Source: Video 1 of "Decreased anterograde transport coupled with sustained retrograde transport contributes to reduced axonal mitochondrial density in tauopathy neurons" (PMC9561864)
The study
The authors express GFP, GFP-tagged wild-type human tau or GFP-tagged tau with the disease-associated P301L mutation in cultured primary cortical neurons from E16-18 mouse embryos, and test whether tau affects the transport and distribution of mitochondria in axons.

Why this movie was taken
Its caption reads "GFP DsRed Mito", so it is taken to be the GFP-only control for the tau movies. It is one narrow strip along an axon. Red is DsRed-Mito, which labels mitochondria; no GFP signal is evident in the two frames seen. Neurons were transfected at DIV4-5 and imaged on a Leica SP8 confocal with a 63x oil lens. The methods give 100 frames at 5 s intervals, but this file has 26 frames, so its real frame interval is uncertain. No clock or scale bar is visible. In the paper's kymographs right is anterograde (away from the soma) and left is retrograde; that this strip has the same orientation is likely but not stated. The authors counted displacement over 5 µm as movement.

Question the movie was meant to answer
In a control axon, which mitochondria move, if any, in which direction, and which stay in place?

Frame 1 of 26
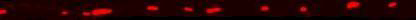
This axon of a cultured mouse cortical neuron keeps its mitochondria as separate short organelles strung along its length, and DsRed-Mito marks about eleven of them here. Most are small dots or short rods lying along the axon. One is clearly longer, with a small neighbour almost touching its end; they could be two organelles, or one that is thinly connected or dividing, and a still frame cannot tell. The stretches between them, including the gap in the close-up, hold almost no signal, so a mitochondrion crossing one should be easy to follow.

From other work, axonal microtubules point their plus ends away from the soma; kinesin-1, coupled through Miro and TRAK adaptors, carries mitochondria outward, and dynein brings them back. Anchors such as syntaphilin hold many in place, often near presynaptic sites, where they supply ATP and buffer calcium. In cultured cortical axons most are usually stationary at any moment.

Tau binds these same microtubules and may affect the motors, so this axon, presumably expressing GFP alone, should give the baseline for the tau axons. One frame cannot separate anchored from moving mitochondria, since a paused one looks the same; these positions are the reference. Anterograde is probably rightward, if the strip follows the kymographs.

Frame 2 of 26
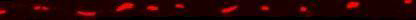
This axon runs two mitochondrial populations at once: some hold position while others between them shift, in both directions. Five stay put, including the one at the strip's left edge and the dots flanking the movers, so the shifts reflect transport rather than drift of the whole axon, and these five are anchored or paused. The long mitochondrion most likely moved rightward, probably anterograde, into the gap by about its own length, and two farther along also appear to have stepped rightward. A small one between them shifted slightly left. The dot nearest the left end probably moved left too, where a close pair now sits with more than twice that dot's signal, so a second mitochondrion has probably joined it, from beyond the left edge or from the long one's neighbour. These matches are inferred from size and order.

The long mitochondrion's neighbour stayed behind, now longer and thinner, so they are separate now; earlier overlap or a recent division would both fit. Kinesin-1 and dynein probably drive the opposing moves. Without scale or timing, the 5 µm criterion cannot be applied.

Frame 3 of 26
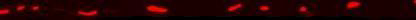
The axon keeps carrying its long mitochondrion rightward, probably anterograde: it has vacated its previous site and most likely now sits roughly two of its own lengths farther on. A second step the same way favours sustained, probably kinesin-1-driven transport over jitter. It now covers the place of the small mitochondrion that lay ahead, and the next small one is also missing from its place. The first may be hidden beneath it; the second, which had shifted left before, may have met them, moved elsewhere or left focus. Overlap at this resolution cannot show fusion.

Near the left end, the close pair has spread apart leftward, probably by dynein-driven retrograde runs at unequal speeds; alternatively one of the two stayed in place while the other overtook it. The rod right of the middle crept rightward again, and the rightmost mitochondrion has shifted to the right edge, where only its end shows.

The long mover's former neighbour, the two dots right of the middle and the rod beyond them hold position, consistent with anchoring. The left-edge mitochondrion now reaches farther into view, so it was probably paused rather than anchored.

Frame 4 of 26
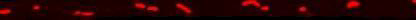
The axon keeps both traffic directions going, and its long mitochondrion most likely made a third rightward step, probably anterograde: a slanted rod now lies ahead of its last position, while two small mitochondria lie at and just behind that position. These are probably the two that went missing there, so overlap explains their disappearance better than fusion; division of the long one remains possible.

The rod right of the middle probably also advanced, by about as much as in its first step and more than in its second, into the previously empty space beside a stationary dot, where it now looks longer and bent. That suggests an uneven run, and the bend may reflect uneven pulling along its length.

Of the left pair, only one dot remains in place; its partner probably continued retrogradely into the left-edge mitochondrion or out of view. The thin former neighbour now shows a small segment at its left end, but its total signal has not risen, so this is more likely a partner sliding out of it or a division than the missing dot arriving. The next two dots and the rod beyond still hold, consistent with anchoring. The right-edge mitochondrion also stays where it was.

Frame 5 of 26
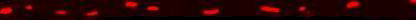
The axon's long mitochondrion keeps running rightward, probably anterograde: the slanted rod has moved on by nearly two of its own lengths into empty axon and now lies straighter. Four rightward steps with no visible reversal make this the clearest sustained, probably kinesin-1-driven run. The bent rod has also advanced and straightened, leaving its old site empty and covering the dot ahead, which had been stationary; this may be passing, docking or fusion, and if the dot reappears there, passing would be favoured.

Several smaller mitochondria head the other way, probably on dynein. Of the two the long one passed, the rear one shifted left while the front one held, which further argues against fusion with it. The segment at the thin former neighbour's left end has separated and moved left, so it was either a division product or a separate organelle that overlapped briefly. The remaining dot of the left pair resumed its leftward drift after pausing. The left-edge mitochondrion has become thicker and nearly doubled its signal, so another mitochondrion has probably arrived beneath it, most likely from beyond the edge.

The small dot and the rod beyond it still hold, consistent with anchoring.

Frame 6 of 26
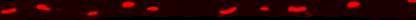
The axon's bent rod most likely ran past the mitochondrion it had covered: a small dot has reappeared at that site, while the rod now lies well ahead over the next stationary dot. This favours passing over fusion or docking, and suggests a moving mitochondrion can bypass an anchored or paused one. Whether it will also clear this second dot is open.

The long mitochondrion kept going rightward, probably anterograde, but by only about one of its lengths, less than in the last interval. Its run persists at uneven speed, as expected if motor engagement or local drag varies.

Near the left end, the separated segment and the drifting dot have left their places, and one longer body with about twice the segment's signal lies between them. The segment, running left, has probably met a rightward runner, most likely the mitochondrion that arrived at the left edge in the last interval. The drifting dot probably joined the left-edge mitochondrion, which reaches farther inward; alternatively, the dot itself reversed and met the segment. The rear passed mitochondrion crept left again, whereas the thin former neighbour, the front one and the far rod hold, consistent with anchoring.

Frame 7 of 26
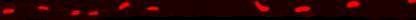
The axon's long mitochondrion most likely sped up again, making a sixth rightward and probably anterograde step of nearly two of its lengths. It has emptied its old site and now overlaps the small dot that the bent rod passed earlier, so the dot's site holds one longer, bent body. Overlap is likelier than fusion, and a second mitochondrion reaching this dot tests whether it can be bypassed again. The bent rod ahead crept only slightly rightward and still covers the next dot, so it has probably paused or slowed there.

Near the left end, the longer body has shrunk to a small dot and another mitochondrion has appeared just left of the thin former neighbour. The two together carry about the signal of the longer body, and the neighbour has lost none, so two organelles had overlapped and one now runs rightward, probably anterograde. It is most likely the runner from the left edge, because its two steps would be about equal; the former drifting dot after a reversal is less likely. The rear passed mitochondrion crept left again, whereas the front one and far rod hold, consistent with anchoring.

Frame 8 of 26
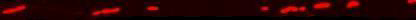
The axon's two rightward mitochondria have most likely both cleared the small stationary ones they covered, so two more bypasses are now visible. The long one advanced about two of its lengths, probably anterograde, leaving a small dot at the site it overlapped. The bent rod ended its pause and ran into empty axon, and the second dot has reappeared behind it. Both dots kept their places, so they are probably anchored or paused, and fusion or lasting docking is now unlikely. The long mover is already close behind the second dot.

Toward the left, the rear passed mitochondrion probably made its largest retrograde step, meeting the thin former neighbour in one elongated cluster. The rod left of that neighbour also vanished, either running rightward into the cluster or leftward. The dot nearest the left end probably joined the left-edge mitochondrion, which now reaches farther inward and has about doubled its signal. That is more than the dot alone accounts for, so another mitochondrion may have entered from beyond the edge. The front passed one and far rod still hold.

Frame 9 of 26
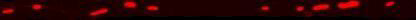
The axon keeps its rightward, probably anterograde traffic running past organelles that hold still. The long mitochondrion most likely cleared the second dot, advancing about two of its lengths into the site the bent rod just left, while that dot remains nearly in place. The bent rod has probably reached the far rod, because one longer body now covers that site; this is another possible bypass, though fusion or docking remains open. The right-edge mitochondrion has gone from there and a small one now lies farther inward, probably a retrograde run driven by dynein.

The elongated cluster has come apart. The body left at the thin former neighbour's site is longer and about twice as bright as that neighbour was, so a second mitochondrion has stayed with it. A compact mitochondrion now lies in the once-empty axon to its right. Most simply, the rear passed mitochondrion stopped on the neighbour and the rightward-running rod emerged on the far side; the rear passed one reversing while the rod stopped would also fit. Near the left end, the merged body has become two, so it was probably an overlap, with one now moved rightward; a retrograde arrival from the cluster is also possible. The front passed mitochondrion still holds.

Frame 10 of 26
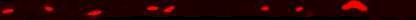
The axon's rightward, probably anterograde traffic has brought its long mitochondrion to the far rod: the long one has left its place beside the second dot, which still holds, and one larger, arched body now covers the far rod's site. This body probably contains the long mitochondrion, the far rod and perhaps the bent rod. The small mitochondrion to its right has also vanished, either continuing left into the cluster, probably on dynein, or turning back out of view. Earlier overlaps here came apart again, so crowding is likelier than fusion, but the arch alone cannot exclude it.

The compact mitochondrion has probably run rightward past the front passed one, whose site stays occupied while a slanted rod now lies just beyond it; alternatively, both stepped right. Near the left end, the separated mitochondrion moved rightward again, favouring a rightward run over a retrograde arrival. The body at the thin former neighbour's site looks shorter, yet stays brighter than the neighbour alone was, so the two organelles there have probably come to overlap more closely. The left-edge mitochondrion and the two dots hold, consistent with anchoring.

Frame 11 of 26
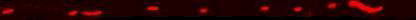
The axon's crowd at the far rod is probably sorting itself into its two traffic directions. The arched body has become a longer, wavy one reaching into previously empty axon on its right, as expected if the long mitochondrion is emerging beyond the far rod, probably anterograde on kinesin-1. A small mitochondrion now lies just left of it, most likely the inward-running one that vanished there, having crossed to the other side on dynein. This favours crowding over fusion, though division of the cluster could also release a small piece, and the wavy body's parts remain unresolved.

The slanted rod left the front passed mitochondrion and ran more than two of its lengths rightward, while that one held, supporting the bypass reading. Near the left end, the separated mitochondrion took another rightward step, now nearly reaching the thin former neighbour. The body there is long again without a visible arrival, as expected if two organelles share the site and shift against each other. The left-edge mitochondrion and first dot still hold, consistent with anchoring, while the second dot keeps creeping slightly left.

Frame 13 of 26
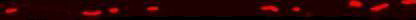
The axon's crowd at the far rod has come apart. The wavy body first pinched near its right end and is now two separate mitochondria, a compact one probably at the far rod's site and a slanted rod beyond it. This fits overlapping organelles moving apart, though division cannot be excluded. Another mitochondrion lies at the right edge, and the crowd lost about as much signal as this one carries, so it is most likely the long mitochondrion leaving anterogradely. A faint spot at that edge before the split finished keeps a retrograde arrival possible.

Farther left, the separated mitochondrion most likely merged in outline with the thin former neighbour and emerged on its right, while the neighbour held: another bypass in the probably anterograde, kinesin-1 direction. The slanted rod beyond the front passed mitochondrion ran rightward in two similar steps and now overlaps the first stationary dot. The small inward-running mitochondrion came up beside the second dot and then disappeared, so its retrograde run probably continued under that dot or into the first dot's cluster. The front passed mitochondrion still holds, whereas the left-edge one crept slightly rightward.

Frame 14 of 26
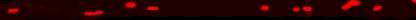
The axon's slanted rod most likely kept running rightward, probably anterograde on kinesin-1, and passed two stationary organelles in one interval. The first dot's site again holds only a compact body, the second dot is unmoved, and a mitochondrion now lies just beyond it. That distance matches the rod's earlier steps, so the dots did not noticeably slow it. The small inward-running mitochondrion is still not seen separately; the first dot is slightly brighter than before, so it may lie beneath it, or it could be the organelle beyond the second dot after a reversal.

Farther left, the separated mitochondrion made another rightward run across empty axon and is now close behind the front passed one, which holds, setting up another bypass.

The compact mitochondrion at the far rod's site has gained a segment on its left, and the rod beyond has shrunk, losing about as much signal as the compact site gained. An organelle has therefore probably run left from the rod past the compact one, likely on dynein; it was either a partner hidden against the rod or a piece divided from it. The right-edge mitochondrion moved outward and is nearly out of view, so it did not replace the rod. The left-edge mitochondrion crept rightward again, so it is not firmly anchored.

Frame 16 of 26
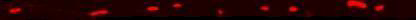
The axon's separated mitochondrion completed another bypass: it covered the front passed one, then emerged beyond it after two similar rightward steps, probably anterograde on kinesin-1, while that one held. A small mitochondrion then appeared left of the first dot and moved farther left. This is probably the missing inward-runner, now slower on dynein, so the idea that it reversed under the second dot looks less likely.

Farther right, two mitochondria probably crossed. The slanted rod most likely ran to just short of the far rod's site and then merged in outline with the compact body there, which is now longer. The segment on that body's left probably ran retrogradely beside the second dot and then over it, leaving one brighter spot. Alternatively, the segment went out and came back while the slanted rod reversed onto the dot.

The body at the thin former neighbour's site has shifted slightly rightward, by less than half its length. It still carries about twice the neighbour's own signal, so one of two overlapping organelles may be moving rather than the neighbour itself. The first dot still holds, which argues against drift. The right-edge mitochondrion has probably left view.

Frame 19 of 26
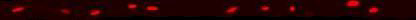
The axon's two traffic directions crossed again, and its crowded bodies came apart. Of the body at the far rod's site, one part probably ran on rightward past its neighbour and out of view, likely anterograde on kinesin-1, leaving a compact mitochondrion in place. This supports bypass over fusion. The segment over the second dot emerged on its left, passed the first dot and ran steadily retrograde, probably on dynein, as both dots held. It has probably met the rightward-running separated mitochondrion, since one slanted body now lies where the two paths converge.

The small inward-runner most likely crossed that same mitochondrion earlier, then passed the front passed one at increased speed.

The thin former neighbour shed a small mitochondrion that is moving leftward, leaving a shorter body. The signal at this site had stayed near double since the rear passed mitochondrion reached it and has now returned to its earlier level. This favours two overlapping organelles separating, with that mitochondrion or a part of it resuming its retrograde run, over division; the shed one looks dim, so division remains possible. The mitochondrion nearest the right edge crept left.

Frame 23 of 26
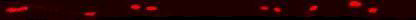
The axon's converged body resolved into two movers heading opposite ways, so they had crossed rather than fused. The separated mitochondrion ran rightward over the first dot, then the second, and is now beyond both, probably anterograde on kinesin-1. Its partner made several leftward steps, probably on dynein, and most likely passed the front passed mitochondrion in a longer last step; the two could instead have changed places, with the resident moving off.

The second dot, which had only crept left so far, by little more than its own width in all, has left its site, and a small mitochondrion now lies between that site and the first dot. In this one step it covered more than in all its earlier creep, probably retrogradely just after being passed, so it was paused or loosely held rather than permanently anchored; alternatively, the dot moved rightward and the passing mitochondrion reversed.

Farther left, the small inward-runner crossed the thin former neighbour and followed the shed mitochondrion to the left-edge one. That body is now longer and about twice as bright, through overlap or fusion, unless a runner left view. The first dot and the two rightmost mitochondria hold.

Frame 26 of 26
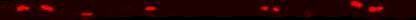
The axon sustains both traffic directions to the end. The separated mitochondrion kept running rightward, probably anterograde on kinesin-1, in three similar steps. It crossed the first of the two rightmost mitochondria, which briefly lengthened and then stayed behind, and now lengthens the last one's outline.

The leftward runner, probably on dynein, moved from beside the front passed mitochondrion onto the thin former neighbour, then emerged dimly on its left. A slanted mitochondrion now lies farther left, where this runner's next step would bring it. However, it is far brighter than the runner was, and the left-edge body has just become compact and lost nearly half its signal. A rightward exit from that body is therefore likely, and the two may be overlapping as they cross. The left-edge body's shortening favours overlap over lasting fusion.

The displaced small mitochondrion now holds beside the first dot, consistent with renewed pausing. The front passed one and first dot have held nearly throughout, the best candidates for anchoring.

This presumed control axon thus carries sustained bidirectional traffic past stationary mitochondria; without scale, the 5 µm criterion remains untestable.

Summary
The axon uses one microtubule track system for three mitochondrial behaviours: running outward, running back, and holding position. From other work, kinesin-1 drives outward runs, dynein drives returns, and anchors such as syntaphilin hold residents (PMC10011603). None of these was imaged here.

Times are frame numbers because the interval is uncertain. In frames 1–10 a long mitochondrion and a rod ahead of it ran rightward, probably anterograde. The long one covered nearly equal distances in frames 1–5 and 5–9, passing small stationary mitochondria that reappeared behind it. In frames 9–13 the runners and a resident rod crowded into one body, which came apart again. In frames 13–19 further rightward runners crossed small mitochondria heading left. In frames 19–26 one rightward runner passed both middle dots and reached the last mitochondria, while its oppositely moving partner continued left. The dot right of the middle had crept slowly left until then, and was displaced in a larger step by frame 23.

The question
The movie answers partly. Mitochondria clearly move in both directions while others stay. The best evidence for rightward runs is the long mitochondrion and rod (frames 1–9) and the separated mitochondrion (frames 9–26). For leftward runs it is a small mitochondrion that left the right edge by frame 9 and most likely crossed almost the whole strip by frame 23, with brief overlaps, and a second one clearest in frames 18–22. The mitochondrion left of the middle, the first middle dot and, less certainly, the far-right rod occupy nearly the same sites from frame 1 to 26, with brief overlaps. These are the best candidates for anchoring. About five of the eleven mitochondria in frame 1 had moved by frame 2. Elsewhere about 20% were motile in mouse cortical axons (PMC4684147), and motility was higher in young cultures (PMC6128875); one chosen axon cannot give a fraction.

Identities rest on matching between frames. Anterograde is probably rightward, but orientation is not stated. Without scale or timing, the 5 µm criterion and speeds cannot be applied, and one axon cannot show a tau effect.

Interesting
Moving mitochondria repeatedly passed residents and usually separated within a frame or two. The axon may offer parallel microtubule lanes, so anchored organelles need not block traffic. Movers also cross residents in the paper's P301L tau movies, so passing is not special to this axon. I am fairly confident of passing, less so that no contents were exchanged. Photoactivating matrix GFP in one runner, without the cytosolic GFP, would reveal transfer.

The second middle dot crept left by little more than its own width through frame 21, then probably stepped farther left by frame 23, around when a runner passed it. It may be weakly tethered and dislodged by contact, or released by chance. My confidence is low, with one event and a possible identity swap. Many passages could be scored with faster imaging, with and without syntaphilin.

A leftward runner probably stopped on the thin left mitochondrion around frame 9: the signal there roughly doubled and stayed high. A small leftward-moving mitochondrion then left by frame 19 and the signal returned to its earlier level. A resident may thus mark a site where a mover can pause and resume. Separating overlap is likelier than division, but the departing one was dim, so my confidence is moderate. An outer-membrane marker, labelled Drp1 and super-resolution imaging could distinguish them.

